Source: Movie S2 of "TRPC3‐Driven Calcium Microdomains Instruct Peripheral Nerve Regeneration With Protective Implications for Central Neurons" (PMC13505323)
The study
The authors image calcium close to the plasma membrane of cultured dorsal root ganglion (DRG) sensory neurons, and test how calcium entry channels relate to axon regrowth and neuron survival.

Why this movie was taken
It is part of the basic description of near-membrane calcium in a single DRG neuron cultured for 20 h; no drug or genetic treatment is mentioned. The neuron is probably from a postnatal day 5 rat and probably expresses Lck-GCaMP5g, a membrane-anchored green calcium indicator that is brighter when calcium rises (both from the paper's methods, not the movie caption). It was filmed by TIRF, which sees only the membrane next to the coverslip. The single panel shows the TIRF image as a tilted 3D surface plot: the flat base is the image field, and height and colour (blue low, through cyan, green and yellow, to orange high) presumably both show fluorescence intensity. The methods give about 50 ms exposures and 60 s recordings at about 25°C; the movie has no clock or scale bar, and its playback rate is not stated.

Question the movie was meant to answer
Does near-membrane calcium signal change over time in an unstimulated DRG neuron, and if so where and how?

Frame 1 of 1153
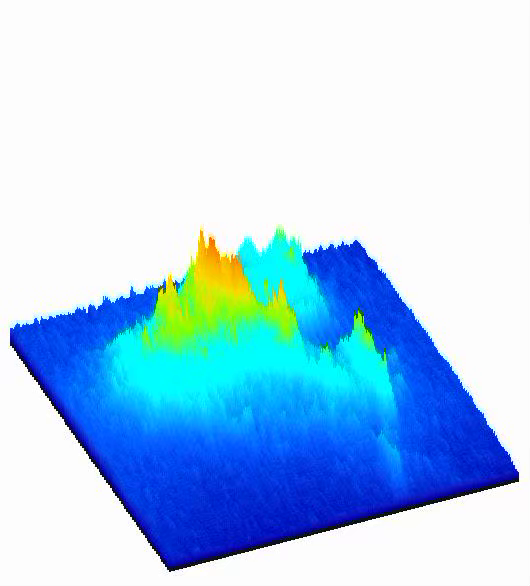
A sensory neuron, taken from a dorsal root ganglion and 20 h in culture, is resting on glass. Dissociation severs its axon, so at this age such neurons are usually regrowing neurites. Neurons generally hold cytosolic calcium near 100 nM against millimolar calcium outside, so when a voltage-gated, store-operated or mechanosensitive channel opens, calcium rises steeply just beneath the membrane. Buffers, membrane pumps and exchangers, the ER and mitochondria then confine and clear it. The Lck anchor probably holds GCaMP5g at that inner membrane face, and TIRF samples only the part lying against the coverslip. The recording asks whether this membrane stays quiet without stimulation or produces local entry events.

At the start, the neuron's signal is already uneven: a broad raised footprint, probably the adherent soma, carries a jagged high ridge, with a lower ridge behind it and a smaller separate peak to one side, perhaps a neurite base or a cell edge. The surroundings stay near background. One frame cannot show that the high ridge is a calcium hotspot, since denser indicator or membrane pressed closer to the glass would also look bright. Those should stay fairly fixed over seconds, whereas calcium entry should rise and decay over a fraction of a second to seconds.

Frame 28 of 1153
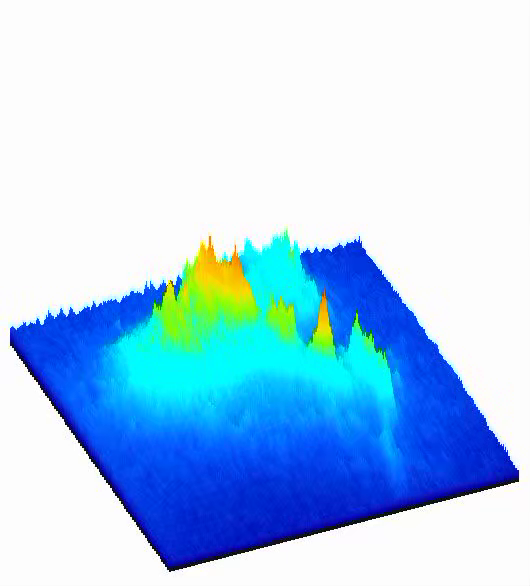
The neuron has produced its first clear local calcium event, without stimulation. In the low saddle between the main ridge and the separate side peak, the near-membrane GCaMP signal is flat until about frame 19, shows a small spike by frame 23, and by frame 28 stands as a narrow peak that reaches the colour level of the main ridge. If each movie frame is one 50 ms exposure, the rise took under half a second.

The rest of the footprint only flickers, so this is not a cell-wide action potential, which would be expected to raise calcium across much of the membrane. A few calcium channels, or a cluster, probably opened here, with buffers and diffusion keeping the rise narrow. Release from ER lying beneath the membrane could look the same, and membrane touching down on the glass remains possible until the peak decays. The main ridge's steadiness favours uneven indicator or adhesion, or sustained calcium, over a brief event.

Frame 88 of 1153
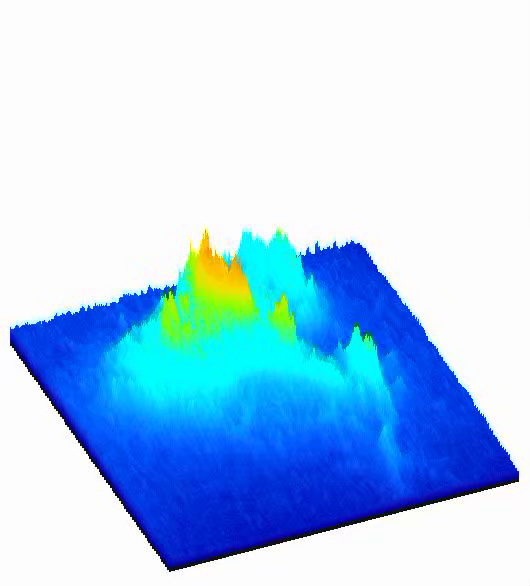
The neuron has ended its local calcium event and returned that patch of membrane to rest. The GCaMP peak in the saddle tops out near frame 31, is a low, jagged rise by frame 38 and is back near its starting level by frame 48, with no recurrence through frame 88. At 50 ms per frame, which fits 1153 frames in a recording of about 60 s, the fall took half a second or less. The channels or release sites probably closed, and calcium then diffused into the cytoplasm, bound buffers and was pumped out. Calcium itself may have fallen faster, because GCaMP5g releases it slowly.

This rapid return argues against lasting membrane contact with the glass, though a brief touch is not excluded. No wave spread from the saddle, but it was not the only patch to change: the shoulder of the footprint on the far side of the main ridge carries a narrow rise from about frame 25 to 45, overlapping the saddle event, and a low rise appears behind the main ridge from about frame 50. Both are small and local. With quiet membrane lying between shoulder and saddle, separate sources are likelier than spread. The main ridge itself stays high and steady, which still fits uneven indicator or adhesion, or sustained calcium.

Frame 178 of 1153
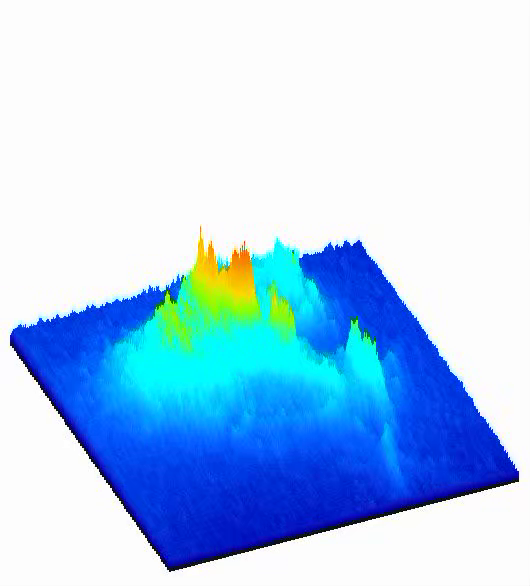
The neuron has produced a second clear local calcium event at a different site, so more than one patch of its resting membrane is active. At the end of the main ridge nearest the saddle, the GCaMP signal is at its usual level at frame 109, tall by frame 117, partly down near frame 125 and tall again at frames 129 to 133, before most of it is lost by frame 138. At 50 ms per frame the pair spans about 1.3 s, and a smaller bump follows near frame 153. This stuttering suggests that channels there reopened repeatedly before finally closing, though repeated ER release could look the same.

The saddle and the side peak show no matching rise, so the calcium again stayed local. This revises my reading of the main ridge as steady: uneven indicator or adhesion may set its base, but one end also carries brief calcium changes. That end has risen again by frame 178, to most of its earlier height, so the site is firing in a train rather than once.

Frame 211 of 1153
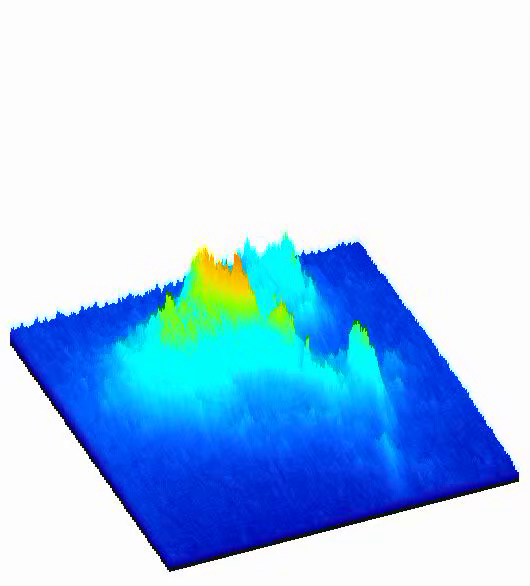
The neuron has let its saddle-end site wind down and then stayed mostly quiet to frame 211. The rise at that end of the main ridge, which peaked near frame 178, was a short calcium event in its own right: the GCaMP signal climbed and was nearly gone by frame 185, about half a second at 50 ms per frame. Two weaker bumps follow there near frames 189 and 201, each smaller than the one before, so the train that began near frame 113 is fading. Channels may be opening less often or fewer at a time, or a local ER store may be running down. A faint rise on the near margin of the footprint also comes and goes around frames 177 to 187.

The side peak and rear ridge keep their usual levels, as expected if sources open independently while pumps and exchangers hold the baseline. Thin spikes in and beside the saddle at frames 195 and 211 are no larger than the usual flicker.

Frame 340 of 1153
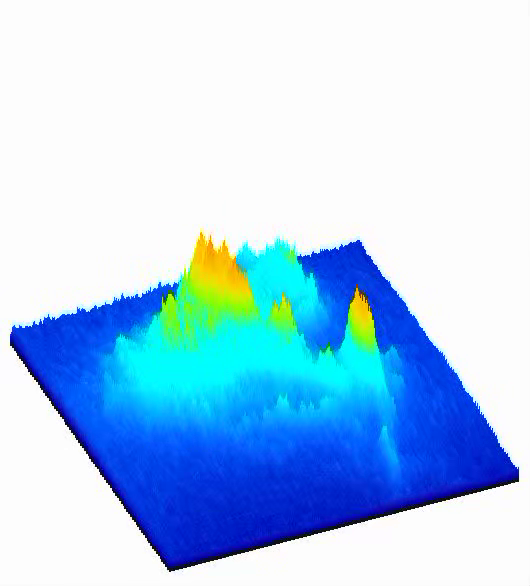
The neuron has fired its saddle again and then become active at the side peak. In the saddle, the GCaMP signal rises by frame 265, climbs in a broad, jagged peak to about frame 291 and collapses by frame 297, so it was on for roughly 1.5 s at 50 ms per frame. That is longer than the first saddle event and spread over a wider patch, with a lower crest, perhaps because openings were scattered over more membrane. Its sudden end again suggests supply switching off.

As the saddle ends, the side peak starts to climb, slowly from about frame 300 and then steeply between frames 325 and 340, into the main ridge's range. The two-stage rise suggests that calcium entry came to outpace clearance as more channels opened; ER release or membrane settling closer to the glass could also do this. The saddle may have primed its neighbour, but the saddle is already low when the side peak rises steeply, so no front links them. A low row of peaks also emerges along the footprint's near margin, and the main ridge is slightly higher by frame 340. The rear ridge does not rise, so several patches are active without a cell-wide response.

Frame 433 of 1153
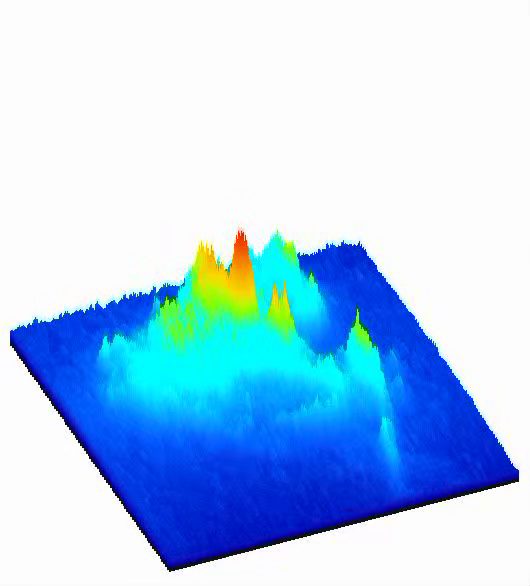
The neuron has ended the side-peak event and fired again at a site it used earlier, so its membrane has recurrent hotspots. The side peak sags gently after frame 350, drops most steeply between about frames 375 and 387, then trails back toward its earlier level by about frame 423. A fast drop with a slow tail fits entry stopping and clearance taking over, perhaps with a little residual supply. Its return weakens the idea of membrane settling permanently on the glass.

The saddle end of the main ridge rises modestly near frame 375, then from about frame 413 carries the tallest GCaMP peak so far, greatest around frames 417 to 431 and starting to ease at 433. Repeated firing there suggests clustered channels, or ER release sites close beneath the membrane. The thin extension beyond the side peak, probably a neurite, also brightens from about frame 389, peaks near 397 and fades by frame 407. The stretch between it and the side peak stays low, so independent local activity is likelier than spread along the process. From about frames 405 to 417 the near margin and the outer edge of the footprint light up too, small events that show how widely such sources are scattered.

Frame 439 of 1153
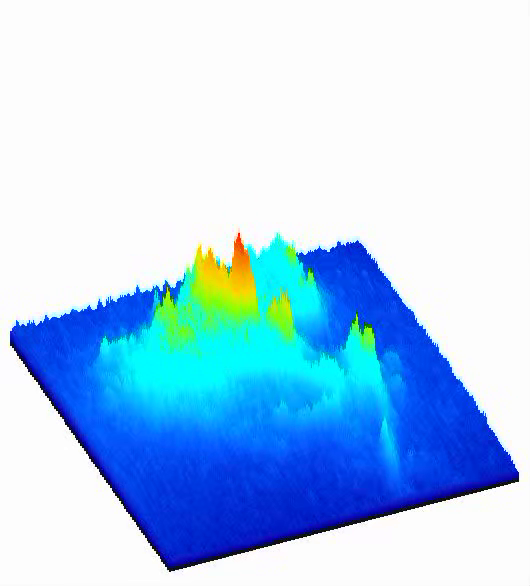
The neuron is beginning to let the event at the saddle end of the main ridge decline, but is still holding it well above rest. Over these six frames, about 0.3 s at 50 ms per frame, the GCaMP peak there stays the tallest in the cell yet is lower and narrower than its maximum a few frames earlier. It has been up without a break since about frame 413, so it has lasted about 1.3 s. The first event's signal lost most of its height in half a second or less, so slow calcium release from the indicator alone probably cannot hold this peak up. Calcium is more likely still arriving, but more slowly than before, as if some channels or ER release sites have closed while others stay open or reopen.

The peak has not widened into its neighbours, so calcium remains confined. The saddle and side peak change no more than their usual flicker. A small bump on the outer flank of the rear ridge and a low rise at the footprint's outer edge are also present, so this hotspot is not acting alone.

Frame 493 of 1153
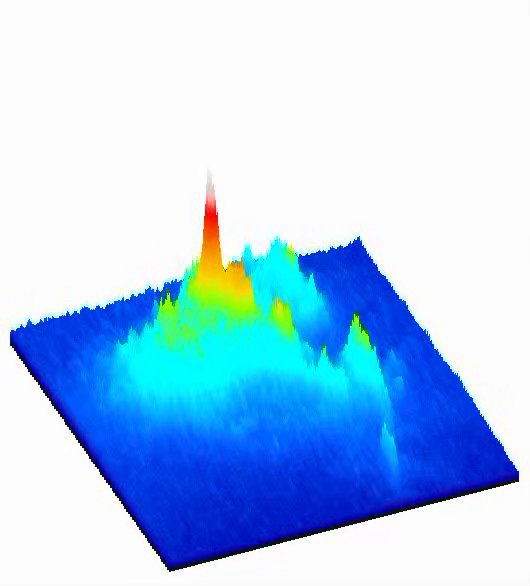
The neuron has fired its largest local calcium event so far, partway along the main ridge, at a spot farther from the saddle than the earlier hotspot. At this far hotspot the GCaMP signal is ordinary at frame 459, towers over every earlier peak by frame 465, is near its maximum by frame 469 and is still high at frame 493. At 50 ms per frame, the rise took about half a second and the plateau has lasted at least 1.2 s. This suggests abrupt opening of a channel cluster, or ER release, followed by continued supply that matches clearance. Denser indicator on this bright ridge could exaggerate the size.

The saddle-end event meanwhile subsides, lower at frame 466 and near its usual level soon after frame 493. Calcium from it could have primed this neighbour, but a dip persists between them and no front crosses it, so separate firing is likelier. A small saddle rise from about frame 469 to 479 quickly shrinks, and the side peak and rear ridge do not join in: even this strong event stays confined.

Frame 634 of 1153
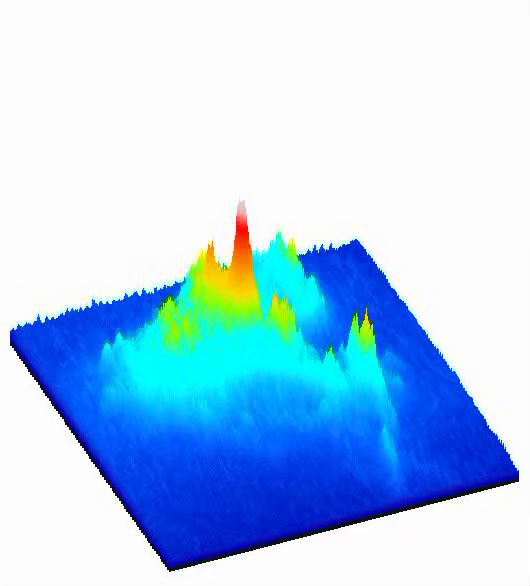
The neuron has ended its largest event and handed the main ridge's activity over to the saddle end, which fires again. At the far hotspot, the GCaMP signal stays near its maximum through about frame 579, is falling by frame 587 and is close to its usual level by frame 605. At 50 ms per frame, that is nearly 6 s of plateau, then a fall within roughly 1.2 s. A long, flat plateau with a quick end suggests supply that switches off, perhaps a channel or cluster staying open and then closing, although GCaMP saturation could flatten the top.

The saddle end behaves differently. It starts to rise near frame 555, while the far hotspot is still high, and climbs for more than 2 s to its maximum near frame 603, then holds through frame 634. So gradual a build-up suggests channels or release sites recruited one after another rather than opening together. Ridge membrane between the two also brightens modestly near frames 525 and 555 to 580. Calcium from the far hotspot may therefore have primed the saddle end, but the dip between the two peaks remains and no front crosses it. Lower, brief rises appear in the saddle around frames 497 to 525 and on the rear ridge near frame 513; the side peak mostly flickers.

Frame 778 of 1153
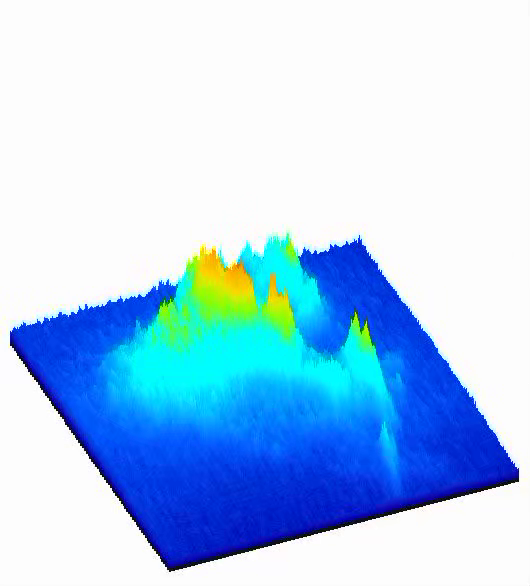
The neuron has held its saddle-end hotspot active for longer than any earlier event, then shut it off. The GCaMP peak there stays high without a break from about frame 575 to 755, roughly 9 s at 50 ms per frame, and is back in the ridge's usual range by frame 775. As at the far hotspot, a long plateau ends within about 1 s, so both probably have a supply that stays on and then switches off, through channels or ER release. From about frame 681 to 735 the peak also grows a shoulder on its ridge side. That shoulder appears and then drops within about 0.3 s while the hotspot beside it stays high, so it is probably a third, separately gated site rather than calcium diffusing sideways.

Other patches fire meanwhile. The outer edge of the footprint, on the far side of the main ridge, carries a low rise from about frame 635 to 700, over 3 s. The outer flank of the side peak fires for about half a second around frame 701, with the adjoining side peak modestly higher, and the saddle fires for about 1 s, ending by frame 739. Brief and prolonged events therefore coexist, probably reflecting local differences in gating or clearance.

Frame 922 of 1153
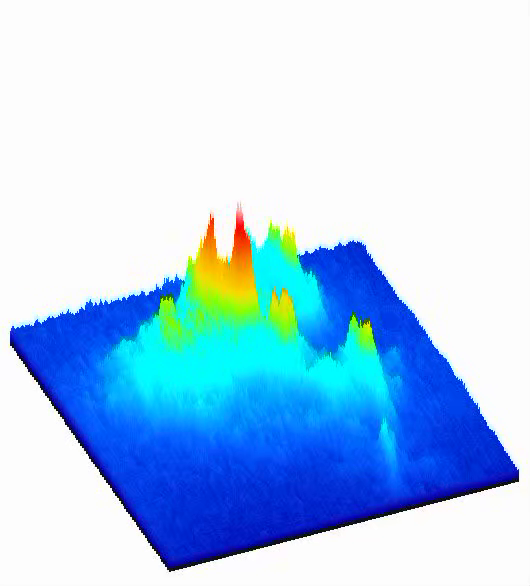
The neuron has reactivated both hotspots on its main ridge, and each switches on its own schedule. The saddle end is quiet through frame 807, stands tall from about frame 815 to 831, then loses most of its height. As it drops, the far hotspot rises, stands high from about frame 835 to 875 and is close to its usual level by frame 890. The saddle end meanwhile returns by frame 871 and stays high to frame 922, and the far hotspot is climbing again by then. Each can be on while the other is low, with a dip between them, which argues for local gating rather than one shared wave or change in voltage.

At 50 ms per frame, the saddle end's first firing lasted only about 1 s, against about 9 s before, and the far hotspot's about 2.7 s, against nearly 7 s. The same site therefore gives both short and long events, so chance opening and closing probably contributes to duration along with local differences.

The rear ridge, steady for most of the recording, also begins to rise from about frame 905 and is clearly higher by frame 922. Its start does not match a switch at either hotspot, so it is probably another local source. The side peak and the small peaks near the saddle mostly flicker.

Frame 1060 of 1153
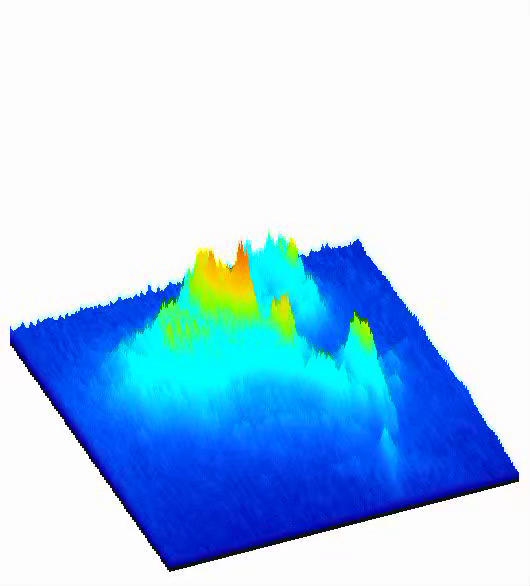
The neuron has switched off both main-ridge hotspots, then restarted only the saddle end. The far hotspot fades from about frame 945 to 960 and the saddle end drops between frames 955 and 963, though it keeps a small remnant. The saddle end's GCaMP signal climbs again from about frame 975, is tall from about frame 983 to 1037 and narrows to near its usual level by frame 1060. At 50 ms per frame, the pause was under 1 s and the new event lasted about 4 s, with a fall of over 1 s, slower than before, as if sources closed one by one. The near-simultaneous shut-offs could reflect a shared influence, such as a voltage change, or coincidence; the solo restart still favours local gating. So quick a return means the channels were probably not left in lasting inactivation, or that an ER store was never deeply drained.

The rear ridge has meanwhile carried a prolonged event. Its back part is high from about frame 920 to 970 and is falling by frame 979; the parts nearer the viewer stay up, or rise later, until about frame 1005. This staggered order, over roughly 3 s, suggests slow spread or successive recruitment along the ridge, perhaps by calcium released from one patch exciting the next, although weak sources firing in sequence could look alike. The side peak and the small peak beside the saddle mostly flicker.

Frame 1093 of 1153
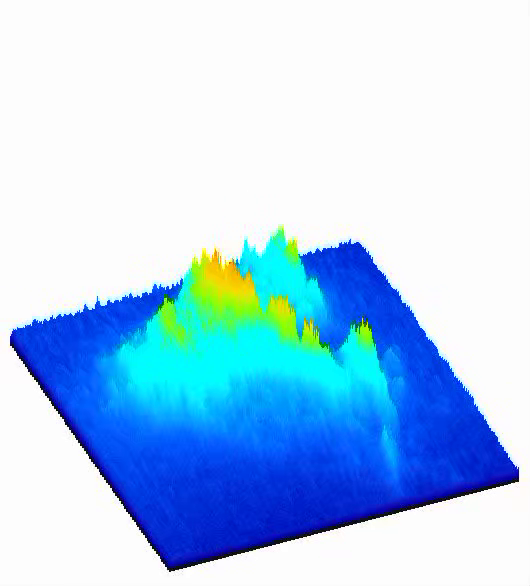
The neuron has kept both main-ridge hotspots off since about frame 1060, roughly 1.7 s at 50 ms per frame, and calcium is now rising in the saddle. The near-membrane GCaMP signal there stays low through frame 1087, then forms a jagged peak by frame 1093, a rise within about 0.3 s. It sits nearer the small peak beside the main ridge than the first saddle event did, so the saddle probably holds several neighbouring sources rather than one. It stands above the flicker of the preceding frames, but whether it becomes a full event is still open.

A rise this fast and narrow fits a few channels opening, or a small ER release, before calcium spreads or is buffered. Because the main ridge is quiet, the saddle does not need a neighbouring hotspot to be active at that moment. A small spot on the footprint's shoulder, on the far side of the main ridge, brightens near frame 1073 and fades within half a second, another brief local change. The small peak beside the saddle, the side peak and the rear ridge only flicker, so the cell as a whole remains at rest.

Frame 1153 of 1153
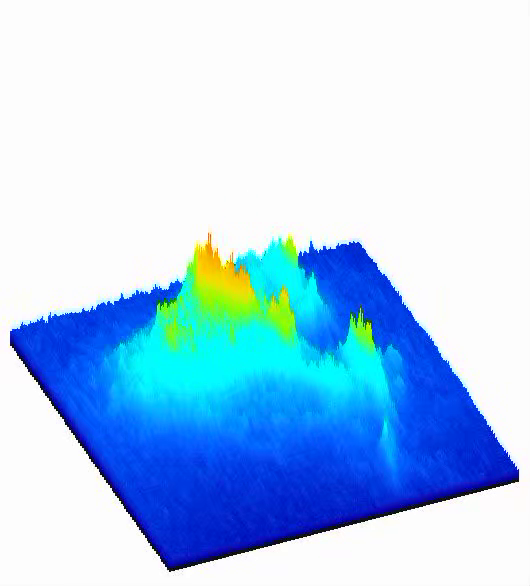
The neuron has ended the saddle event quickly, and its main-ridge hotspots stay off to the end of the recording. The saddle's GCaMP signal is low at frame 1087, jagged at frame 1093, highest around frames 1095 to 1101 and mostly down by frame 1105, with only small spikes left. At 50 ms per frame it lasted under about 1 s, a brief event much like the first in the saddle, so supply probably stopped almost at once and clearance took over. The small peak beside it changes little, so calcium from the saddle did not visibly recruit it. A thin spike on the main ridge at frame 1153 is within flicker.

Over roughly a minute, this unstimulated neuron's near-membrane calcium changed repeatedly, most strongly at two fixed hotspots and less often at many other patches, in both brief and prolonged events, without a cell-wide rise. Most events stayed where they began; only the rear ridge gave a hint of slow spread. That fits locally gated sources, but the movie cannot separate channel entry from ER release, or show whether this activity supports regrowth.

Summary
This sensory neuron keeps resting calcium low, yet small patches of its glass-facing membrane repeatedly let calcium rise, probably through locally gated channels or underlying ER release. Buffers, diffusion and pumps presumably confine and clear it. Times assume 50 ms per frame.

The saddle beside the main ridge fired first, near 1.5 s, and recovered within half a second. The ridge's saddle end fired a fading train from about 5.6 to 10 s. The saddle fired again, for longer, at about 13 to 15 s, and the side peak then rose to a high level at 17 to 19 s. From about 21 s the main ridge dominated. Its saddle end fired from about 20.6 s, its far hotspot held a plateau from about 23 to 29 s, and the saddle end stayed high from about 29 to 38 s, joined by a separate site between the two at 34 to 37 s. Between about 41 and 48 s the two hotspots switched on and off on different schedules. The rear ridge rose from about 45 to 50 s, and the saddle end fired alone on the main ridge at about 49 to 53 s. After a brief saddle event near 55 s, the neuron ended close to its starting pattern. Smaller events appeared at the footprint's edges and along the thin extension, probably a neurite. No cell-wide rise appeared, and only the rear ridge hinted at slow spread.

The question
Yes. The near-membrane GCaMP signal changes repeatedly without added stimulation, mainly at two hotspots on the main ridge, with further events in the saddle, the side peak, the rear ridge and the footprint's edges. Events last from about half a second to about 9 s. Frames 19 to 48 show a brief event; frames 457 to 611 and 575 to 775 show prolonged ones. Frames 831 to 890 show the far hotspot firing and stopping while its neighbour first falls and then restarts.

The movie answers whether, where and how clearly for this one cell, in relative terms. It only partly answers what the changes are: fluorescence is uncalibrated, brief membrane movement toward the glass is not excluded, and entry cannot be separated from ER release.

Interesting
First, hotspot events can hold a long plateau and then stop within about 1 s, but they start differently: the far hotspot rose in about half a second (frames 459 to 469), while the saddle end took over 2 s (frames 555 to 603). Sources may open together in one case and be recruited one by one in the other. Both hotspots reach nearly the same ceiling, so indicator saturation or display scaling may flatten the tops. Confidence in the shape is moderate, in the mechanism low. Calcium-free medium, selective blockers and ER depletion, with a lower-affinity indicator, would test it.

Second, the two hotspots recur at nearly the same places and usually switch separately, though both shut off between frames 945 and 968. In other work, local calcium signals from L-type and TRPV4 channels stay put and come from clusters, whereas single TRPV1 channels in sensory neurons drift as they gate [PMC4337616]; IP3-receptor puffs also come from immobile clusters [PMC8302619]. Fixed sites therefore favour clustered or tethered sources without saying which. Confidence is good for separate switching, low for a shared signal. Patch clamp during TIRF, with statistics from many events, would test it.

Third, activity along the rear ridge was staggered by about 3 s (frames 905 to 1010). Slow calcium-induced recruitment or unrelated weak sources could explain it. Confidence is low from one case; repeats with ER depletion would help.

Fourth, prolonged ridge activity clusters between about 21 and 52 s. This could be a slow excitability cycle, chance or a response to illumination. Confidence is low. Longer recordings at several light doses, with a calcium-insensitive membrane marker to control for movement, would distinguish these.

